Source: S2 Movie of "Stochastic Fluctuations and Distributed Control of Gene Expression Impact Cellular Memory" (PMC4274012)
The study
The authors use clonal human cells (911 line, from embryonic retina) carrying single copies of two reporter genes, CFP and YFP, each driven by an identical CMV promoter at a different genomic site. They study how reporter levels vary over time and across divisions, comparing clones with stable or destabilised reporter mRNA and protein.

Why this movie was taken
It films a clone with the destabilised reporters (AU-rich element in the mRNA, PEST sequence on the protein). Per Fig. 1, CFP is shown red and YFP green; cells with both appear in mixed yellowish tones, and non-expressing cells are black. Colours are artificial. Confocal time-lapse, 10x objective; the straight seams suggest a stitched mosaic of fields. The caption gives one image every 20 minutes for 3 days, but the file's frame count does not match this, so timing is uncertain. No clock or scale bar is visible.

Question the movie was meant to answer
How do the brightness and colour of individual cells behave over time, and how do they compare between mother cells, daughter cells and neighbours?

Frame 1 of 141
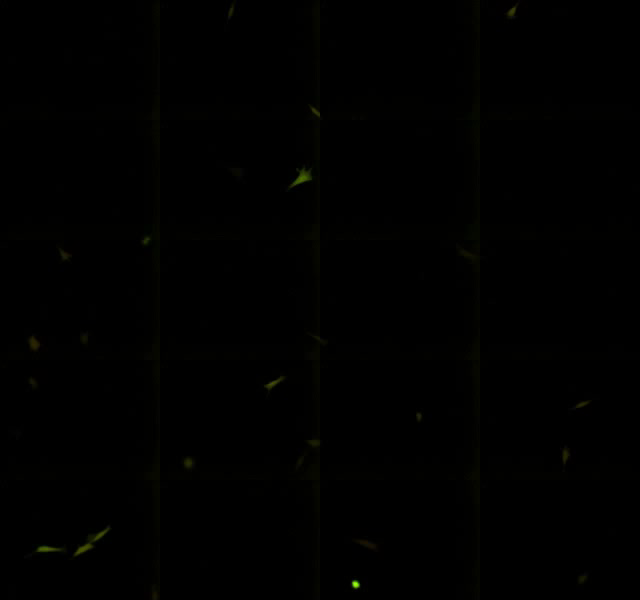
These cells are one clone of 911 human embryonic retinal cells, so they share a genome: a single CFP gene and a single YFP gene, each behind the same CMV promoter but at a different chromosomal site. Mammalian transcription is known to come in short bursts separated by silent intervals (PMC4547851). Here the AU-rich element speeds mRNA decay and the PEST sequence sends the protein to the proteasome, so each cell keeps only a short memory of past transcription. Total signal should therefore follow recent expression, and the CFP/YFP balance should show whether the two loci vary together (shared cell state) or separately (local chromatin, chance bursts). Division will test whether daughters inherit their mother's level.

At the start, the clone is already heterogeneous. About two dozen sparse cells are detectable, mostly faint and carrying both reporters. A broad upper-central cell with several protrusions and, well apart from it, three adjacent spindle-shaped cells at the lower left express more strongly, with YFP prominent, while a few dim cells lean toward CFP. The similar levels of the three adjacent spindles could reflect common descent, but their history is unseen. The brightest cell is compact and round, perhaps entering mitosis or dying; rounding alone concentrates fluorescence. Cells below detection are invisible, so the expressing fraction is unknown.

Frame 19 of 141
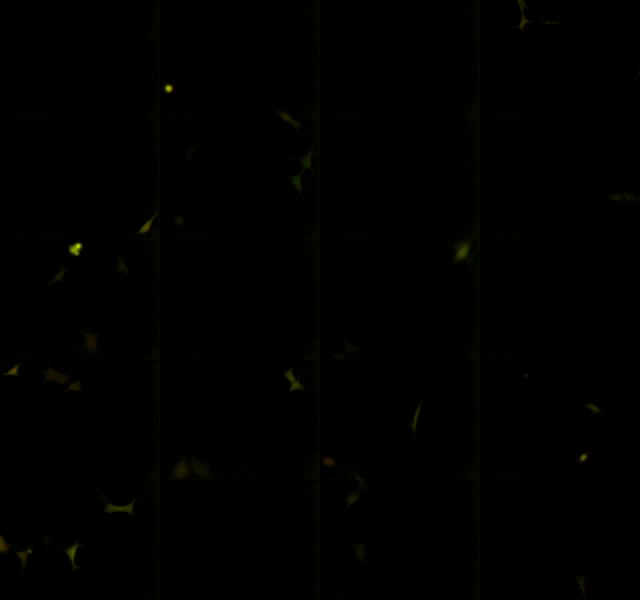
The reporters are tracking recent expression while some cells carry their colour through likely divisions. The broad YFP-rich cell rounds up and its peak brightens while its total signal hardly changes, so rounding only concentrates what is there. Total signal then falls steadily as it respreads, by about 70% for CFP and 60% for YFP, and two faint, YFP-dominated cells end in its place, probably its daughters. Because this is a loss of the summed signal, dilution between daughters cannot explain it; degradation must be outpacing new synthesis. CFP falls earlier and further, which fits the two loci varying separately.

A CFP-leaning cell near the left edge also rounds, flattens and ends beside a second CFP-leaning cell. If these are sisters, the reporter balance outlasts division, through inherited protein and mRNA or heritable promoter state; neighbours in this same clone keep different balances.

The initially round bright cell spread again and stayed strongly YFP-rich before leaving the field, so it was not dying. Farther up the left side, a compact YFP-rich cell and a CFP-leaning spindle come into contact, and a bright lobed body carrying both reporters appears there. Overlap of the two could explain it, as could division or blebbing toward death.

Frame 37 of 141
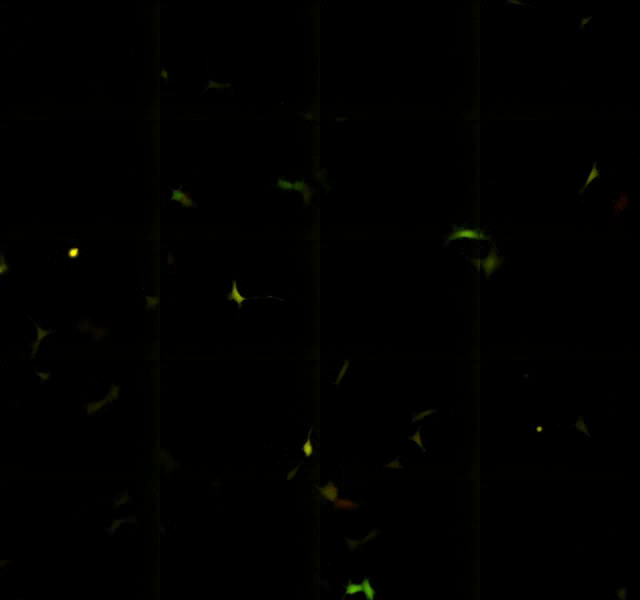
Likely sisters are raising both reporters together, so much of their change is probably shared cell state rather than one locus acting alone. A YFP-rich cell in the right-central area gives way to two faint cells, almost certainly by division. Each then gains roughly four- to fivefold in both CFP and YFP over about ten frames. Newly made protein is needed for this, because degradation and growth only lower the signal. On top of the shared rise the balance drifts apart modestly: one sister becomes more YFP-dominant while its partner keeps its ratio and stays dimmer. In mouse stem cells carrying short-lived reporters, sisters likewise show correlated, often synchronous activity (PMC6418128).

A CFP-leaning pair at the lower left behaves the same way: both cells strengthen together, round up in the same frame, respread dim, and then fade together. Near the bottom edge, a bright round cell is followed by two similarly YFP-rich cells.

A migrating cell near the centre doubles both reporters at a constant ratio without rounding, again a shared rise. The lobed body at the left comes apart into a YFP-richer round cell and a CFP-leaning spindle. Since differently balanced cells had met there, contact explains this at least as well as division. The spindle later rounds up, perhaps entering mitosis.

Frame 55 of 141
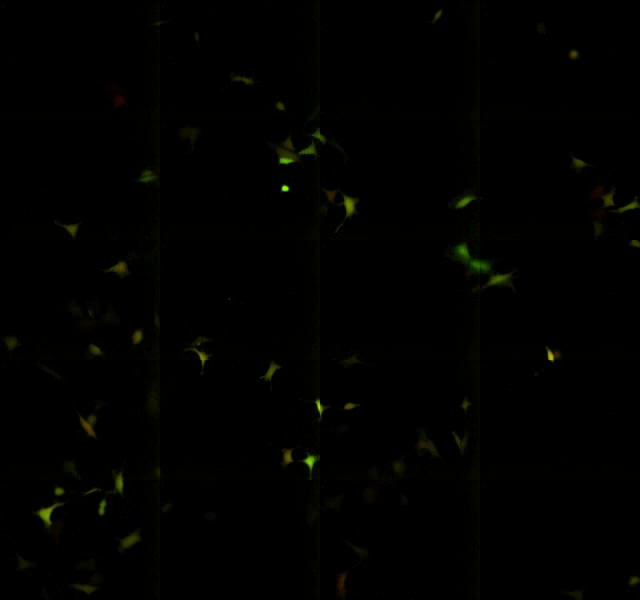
The clone is proliferating, and relatives share division timing as well as reporter output. In the right-central pair, the more balanced cell rounds into two touching lobes and its YFP-rich sister rounds one frame later, so the sisters divide almost together. Four cells then occupy that area. The two adjacent ones, probably from the YFP-rich sister, stay strongly YFP-dominant, while the others keep more CFP, so each branch starts with its mother's balance even as total signal falls.

At the left, the bright round cell gives way to two similarly dim, balanced spindle cells, so that division seems symmetric and the mother's brightness came partly from rounding.

The upper-central group expands into a cluster mixing YFP-rich and CFP-leaning neighbours, which argues against a shared local environment setting the balance. At lower left, several cells now express YFP strongly. Division, immigration and newly raised transcription could all contribute to the roughly doubled number of detectable cells.

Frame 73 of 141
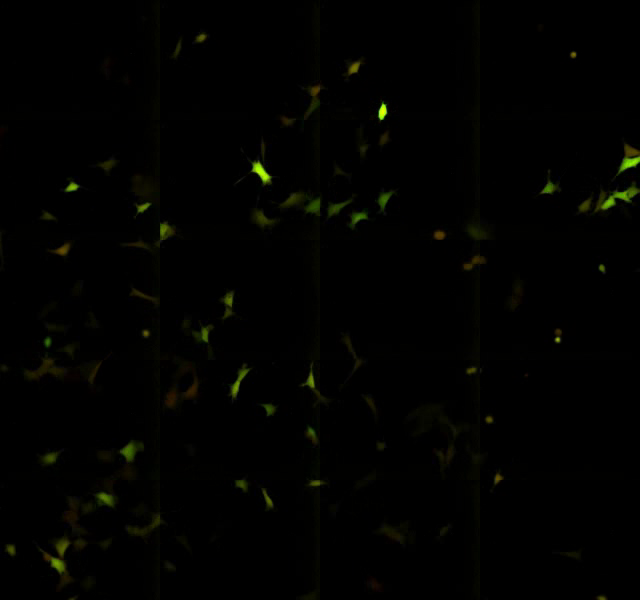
Reporter colour outlasts division here, but only for a while. Above the centre, a bright YFP-rich cell rounds up and yields two respread cells that stay matched and strongly YFP-dominant while moving apart through several frames. With destabilised products, such persistence probably needs continued YFP synthesis in both, perhaps from inherited promoter state, as well as inherited mRNA and protein.

In the upper-central cluster, a spread cell brightens progressively without rounding while nearby cells stay dim. Renewed expression is the likely cause, since concentration by rounding cannot explain it.

The right-central family limits the earlier idea of persistent YFP dominance. Its four cells can be followed throughout, and all drift from YFP excess toward CFP without new arrivals. Summed YFP falls by about two-thirds and CFP by only about a quarter, so output from the YFP locus has dropped in the whole family while CFP is largely maintained. The cells then begin rounding within a few frames of each other, so cousins still share cell-cycle timing.

Near the right edge, several bright bodies round up, then bright spread cells occupy the area, probably after divisions. Farther down, a bright spindle shrinks into a small round body beside a dimmer one that already touched it. Neither moves or respreads, so death is more likely than division.

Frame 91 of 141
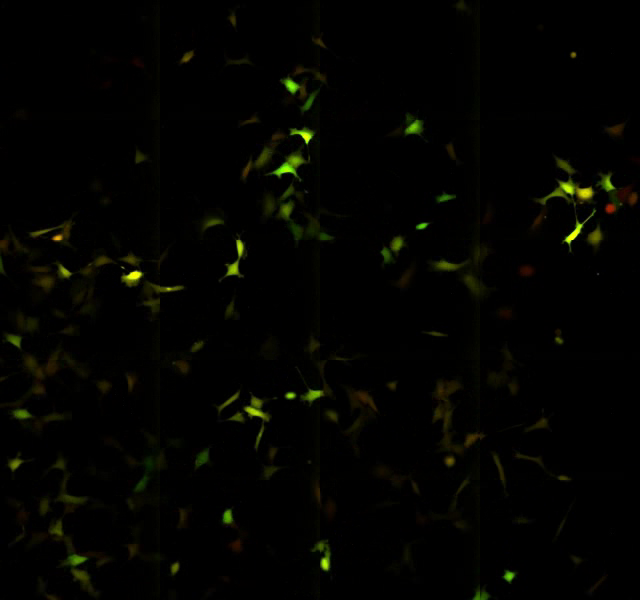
Promoter activity is probably being carried through division in some families. The upper-central cell that had brightened without rounding now becomes compact and gives rise to two touching cells, which separate, respread and stay similarly bright and YFP-dominant for several frames. The compact YFP-rich cell farther toward the centre also appears to yield a matched pair. Halved and unstable inherited product should fade, so continued YFP synthesis in both sisters is likely.

Other families follow different courses. The right-central family finishes dividing within about a frame and fades in both reporters. A separate group of cells below it gains both reporters with CFP leading, roughly tripling its summed signal, then partly dims; cell numbers rise too, but the shift toward CFP suggests a transient shared rise. Near the right edge, strongly CFP-dominant cells lie among YFP-rich and balanced ones, so contact does not equalise the two loci. At the left, a cell gains almost fourfold in both reporters at a nearly constant balance while staying spread, a clear shared rise without rounding.

The paired round bodies farther down still have not respread, supporting death. Meanwhile the detectable population grows, many of its cells dim.

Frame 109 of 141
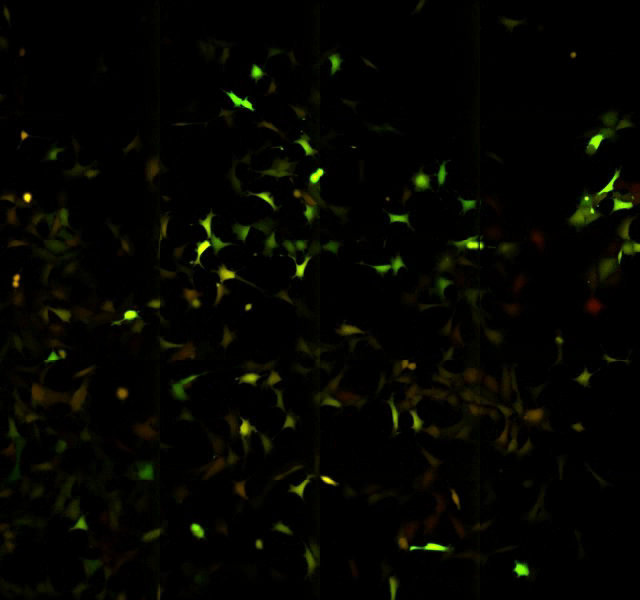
YFP-dominant expression is probably being renewed through another round of divisions. In the gap between the upper-central cluster and the right edge, a spread YFP-rich cell becomes compact and brighter, then gives way to two matched cells with YFP still dominant. They are dimmer than the compact mother, as respreading and sharing of its contents would predict. At the upper left of the cluster, a cell already bright while spread rounds up fully and is replaced by two touching, similarly bright lobes.

The left cell bright in both reporters divides too: it rounds briefly, and two cells of equal brightness and identical reporter balance separate. Both stay bright for about ten frames afterwards, which with unstable products points to continued synthesis in each sister.

Relatives may now form loose territories. YFP-rich cells spread across the upper centre, while the group below the right-central family stays dimmer and more CFP-leaning. Slowly changing promoter states inherited within families would fit, but mixed neighbours persist and migration blurs ancestry. Strongly CFP-dominant cells remain few, mainly toward the right.

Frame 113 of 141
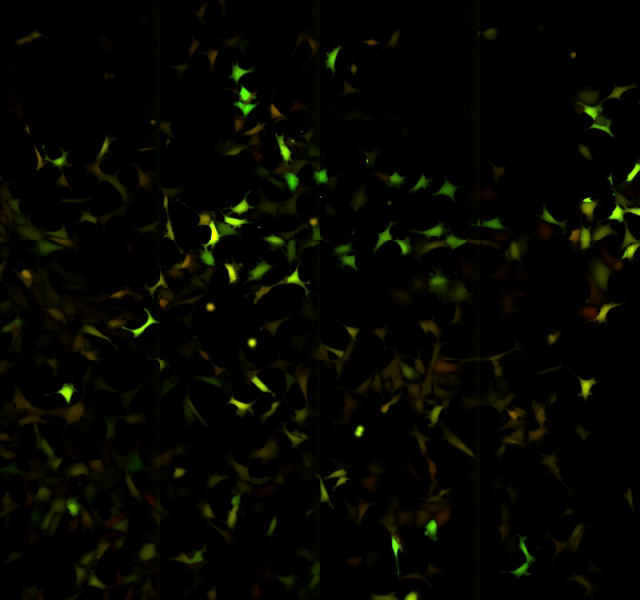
Several divisions can now be followed nearly start to finish, and the daughters mostly keep their mother's reporter balance. In the upper-right part of the cluster, a YFP-rich cell rounds up, splits into two touching cells by the next frame, then separates into a matched YFP-dominant pair. Two YFP-rich cells near the bottom edge round up one after the other and leave similarly YFP-rich pairs. The touching lobes seen last time separate and stay matched.

Rounded mothers look more balanced than before or after, probably because concentrated YFP saturates the display while CFP still rises, so this is not a brief CFP burst.

A more balanced cell near the centre brightens on rounding and is followed by dimmer cells, probably its daughters, as expected if concentration caused the peak. These intervals are too short to tell inherited reporter from renewed synthesis. A strongly CFP-dominant cell still touches a YFP-richer one at the right, so neighbours remain independent.

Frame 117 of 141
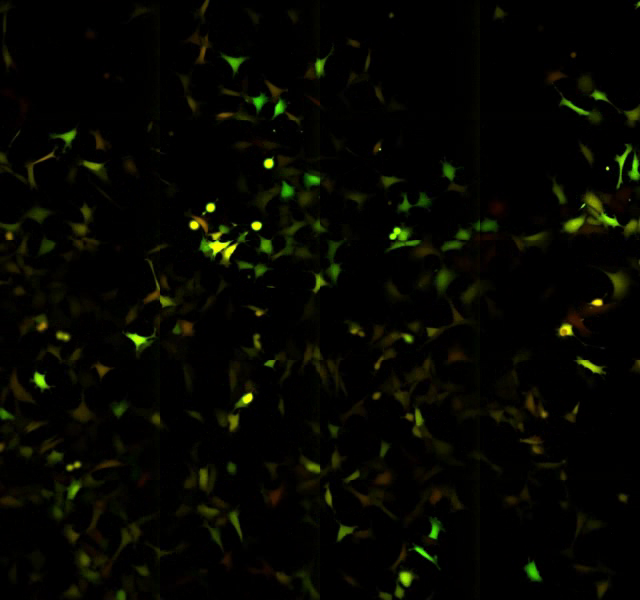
Several YFP-rich relatives in the upper-central cluster probably enter mitosis together: four compact, very bright round cells appear within about a frame, where spread or partly compact cells had been. Near-synchronous rounding would fit sisters and cousins that still share cell-cycle timing, though ancestry is unseen and death cannot yet be excluded. All four look balanced, supporting the idea that display saturation hides their YFP excess. Two adjacent cells are strong in both reporters while still spread, so high expression, perhaps with some overlap, contributes there.

Below the cluster, a bright elongated cell rounds and then gives way to two similar, dimmer cells. Its still-spread neighbour is probably the cell that rounds next. The YFP-rich pair above the cluster separates while staying matched, extending that shared state.

Near the right edge, two compact bodies bright in both reporters now lie beside the CFP-dominant cell. They could be dividing or dying; respreading would settle it.

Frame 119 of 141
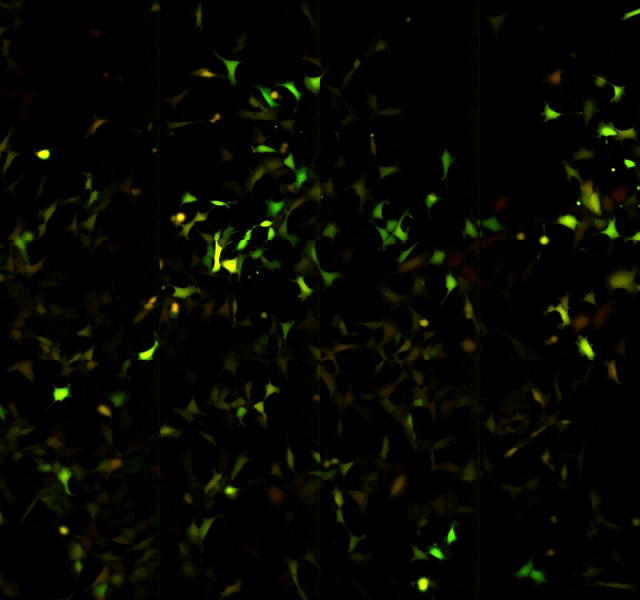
The four rounded cells were dividing, not dying. By the next frame all four are gone. The upper one leaves a matched, YFP-dominant pair, and bright respreading cells occupy the places of the others. The YFP excess reappears on flattening, strengthening the display-saturation explanation for the balanced look of rounded mothers. The four did not leave identical progeny: a brighter YFP-dominant pair now lies beside two dimmer, more balanced cells, so they probably came from mothers with different output.

A CFP-leaning neighbour then rounds up and stays CFP-leaning, so it keeps its own balance among YFP-rich cells. Two adjacent cells remain spread and strong in both reporters, as sustained high expression would predict.

At the left, a moderately bright cell rounds and is replaced by a dimmer pair; a YFP-rich cell nearby then probably rounds too. Toward the bottom right, one YFP-rich cell becomes two touching, dimmer ones. Near the right edge, at least one doubtful compact body appears to respread, favouring survival.

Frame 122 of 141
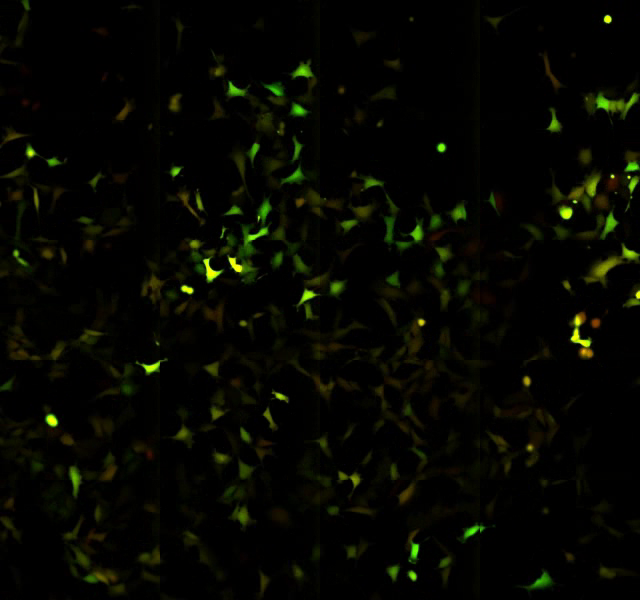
Another wave of divisions is under way, and it helps test the saturation idea. An isolated, moderately bright YFP-rich cell above the right-central group rounds up and stays clearly YFP-dominant, whereas brighter YFP-rich cells at the lower left and near the right edge look more balanced on rounding. Display saturation in only the brightest cells predicts this, while a CFP burst at mitosis does not.

The round left cell becomes a separated YFP-dominant pair, confirming its division. Toward the upper right, a CFP-leaning cell becomes two touching bright lobes, then a dimmer, elongated CFP-leaning form, so concentration raised its signal without changing its balance. Farther down, CFP-leaning rounded cells lie against bright YFP-richer ones, probably fresh daughters, so contact still does not equalise the loci.

Two upper-central cells remain spread and strong in both reporters, which suggests sustained synthesis. One image is repeated, so these changes span only two real steps, too short to separate inherited from newly made reporter.

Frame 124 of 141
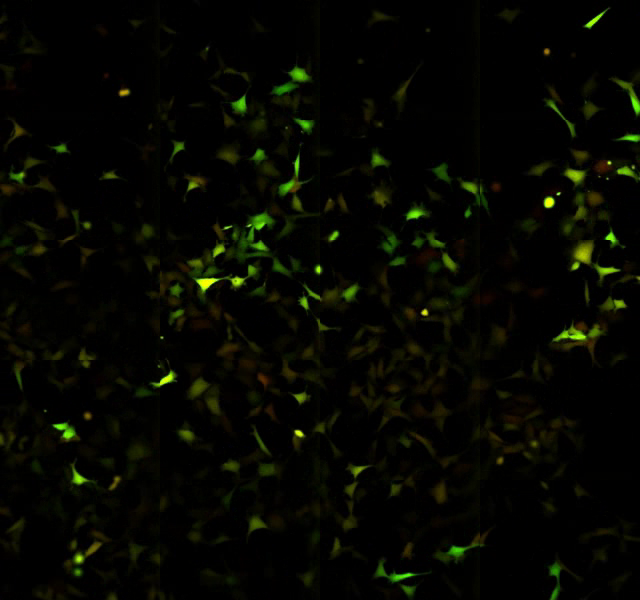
The cells are completing another set of divisions, and daughters start out with the mother's reporter balance. The balanced-looking round cell at the lower left splits and respreads as a touching, YFP-dominant pair, so its YFP excess was only masked by saturation. In the upper-central cluster, a spread YFP-rich cell becomes two bright lobes, then apparently separates into dimmer YFP-rich cells. A CFP-leaning cell at the upper left now forms two touching CFP-leaning lobes.

Rounding does not always end in a visible split. The round cell at the upper right stretches into one YFP-dominant spindle, and the isolated YFP-rich cell leaves a single, dimmer spread cell; a sister could have been missed. Near the right edge, one bright cell loosens and then rounds again beside a small body, so mitotic delay or death remains open. A broad balanced cell below it gains about a third in both reporters while staying spread.

Of the two strong spread neighbours, one stays bright while the other probably divides: two touching bright bodies replace it within a frame, then move apart with the same balance. Together they carry much of its signal, so the dimmer look comes mainly from sharing it.

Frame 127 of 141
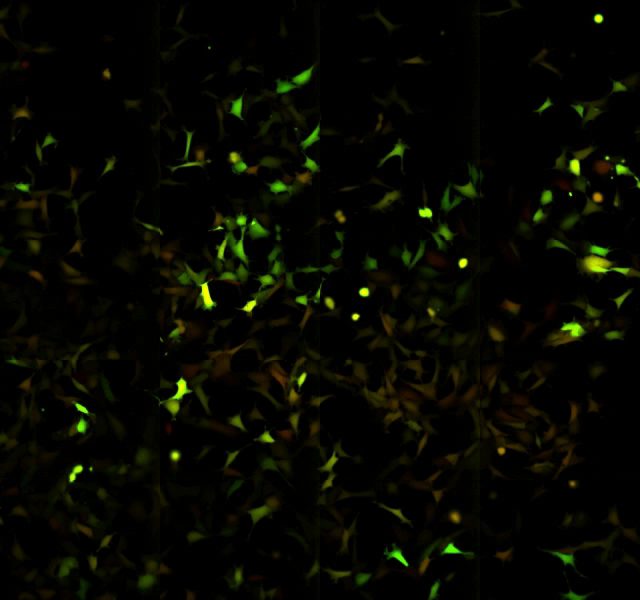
Another round of mitoses starts and finishes, and one resolves an earlier doubt. Near the right edge, the re-rounded cell splits into two touching lobes, then separates into two respreading YFP-dominant daughters, so it was dividing rather than dying. A bright, spread YFP-rich cell just below where the isolated cell had rounded compacts and becomes two lobes, as does one at the lower left; the isolated cell itself stays single, spread and dim. An upper-central cell that was broad, dim and balanced becomes bright on rounding while staying balanced, as concentration predicts without new synthesis. Several cells near the centre now round too, probably entering mitosis.

The upper-right YFP-rich spindle rounds up again, so its previous rounding probably did not complete a division. The strong upper-central cell stays bright. Of the two cells that replaced its neighbour, probably daughters, the nearer becomes brighter and more compact, and its summed signal rises by roughly a quarter to a third, so synthesis of both reporters probably continues after division. One image is repeated, leaving two real steps, too few to separate inheritance from renewed transcription in most cells.

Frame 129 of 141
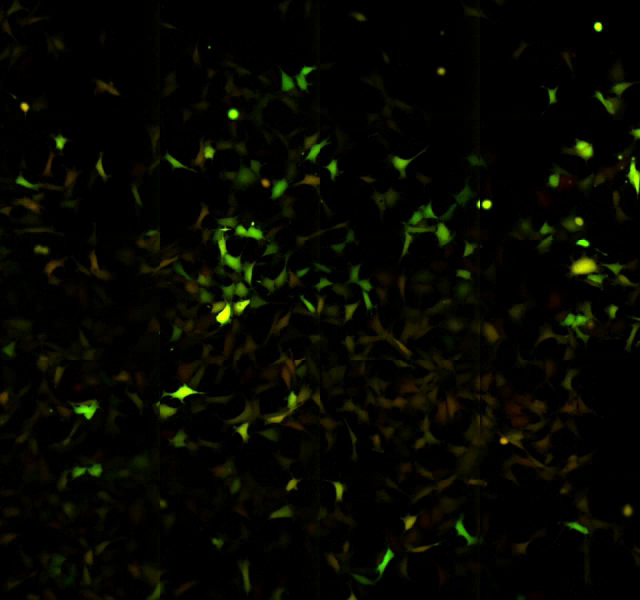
The rounded cells near the centre leave mitosis quickly and dimly. All three are gone one step later, and spread cells that are mostly YFP-richer lie in their area, probably the daughters. Above them, a spread, balanced cell becomes two touching lobes, then dim balanced cells, so division changes its brightness but barely its reporter ratio. The YFP-rich lobed pairs above the right-central group and at the lower left separate into matched, dimmer YFP-dominant daughters. Respreading explains most of this fading, and shared contents the rest.

In the upper-central family, one YFP-rich cell rounds and respreads, and another is now round and still YFP-dominant. A CFP-leaning cell at the upper left also rounds while keeping its lean.

The upper-right YFP-rich cell stretches into a dumbbell but then rounds again, suggesting an unfinished division or poor adhesion; a lost sister remains possible. The strong upper-central cell and the bright likely daughter of its former neighbour, now beside it, both hold their level without dividing, which favours continued synthesis of both reporters.

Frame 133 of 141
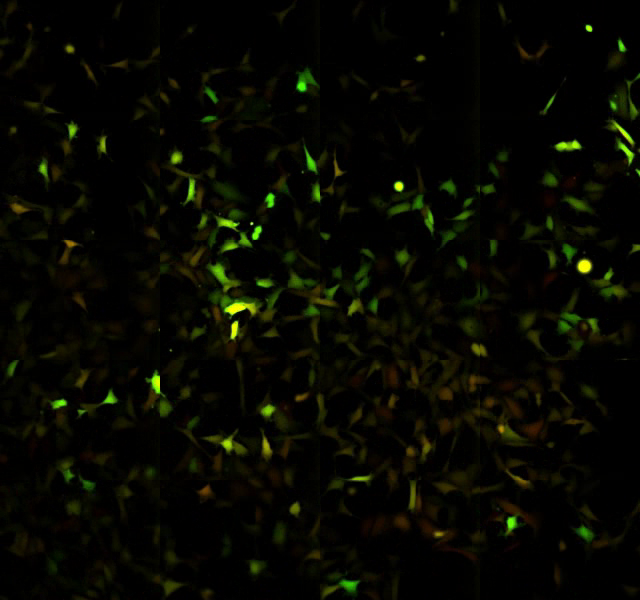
Division keeps passing the YFP excess to both daughters. The round YFP-dominant cell above the upper-central cluster splits into two lobes within a step and ends as a separated, matched pair. Within the cluster, another YFP-rich cell rounds and becomes a lobed doublet; a spread YFP-rich neighbour forms a second. The touching pair at the lower left moves apart while both sisters stay YFP-dominant and alike. To the right of the cluster, a YFP-rich cell looks more balanced on rounding, again as saturation predicts.

Near the right edge, a broad cell strong in both reporters brightens a little more while still spread, then rounds and remains unsplit, so slow mitosis or death is possible. Its round profile covers about twice the area of other rounded mothers, so it may be polyploid, which could also help explain its high output. The upper-right YFP-rich cell stretches into a spindle and compacts again, still without visible division, which favours unstable adhesion or a failed division. The two strong neighbours change shape but stay bright, extending the case for sustained synthesis from both loci. One image is repeated, leaving three real steps.

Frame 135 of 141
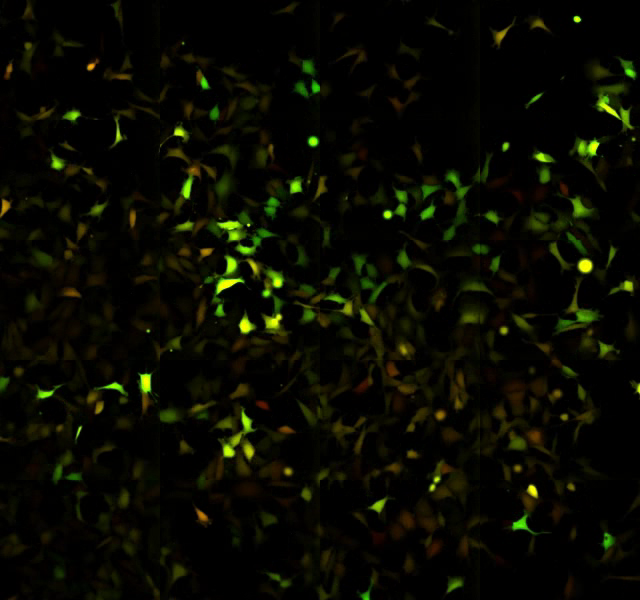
Division keeps handing each mother's reporter balance to both daughters, whichever reporter leads. The round, balanced-looking cell to the right of the upper-central cluster is gone one step later, and YFP-dominant cells in its place are probably its daughters, as saturation predicts. The lobed doublets within the cluster give way to dimmer YFP-dominant cells. Toward the upper right, a YFP-rich doublet separates into a matched pair, while two touching CFP-leaning cells move apart, similarly dim and still CFP-leaning. A YFP-rich spindle above the cluster then rounds up and stays YFP-dominant.

The large round cell near the right edge has neither split nor moved, so prolonged mitotic arrest or death now seems likelier than normal mitosis. The two strong cells move apart and stay spread and bright, again favouring sustained synthesis. Beside them, another cell becomes bright in both reporters, but it sits by compact bodies, so concentration or overlap could explain that as well as new expression.

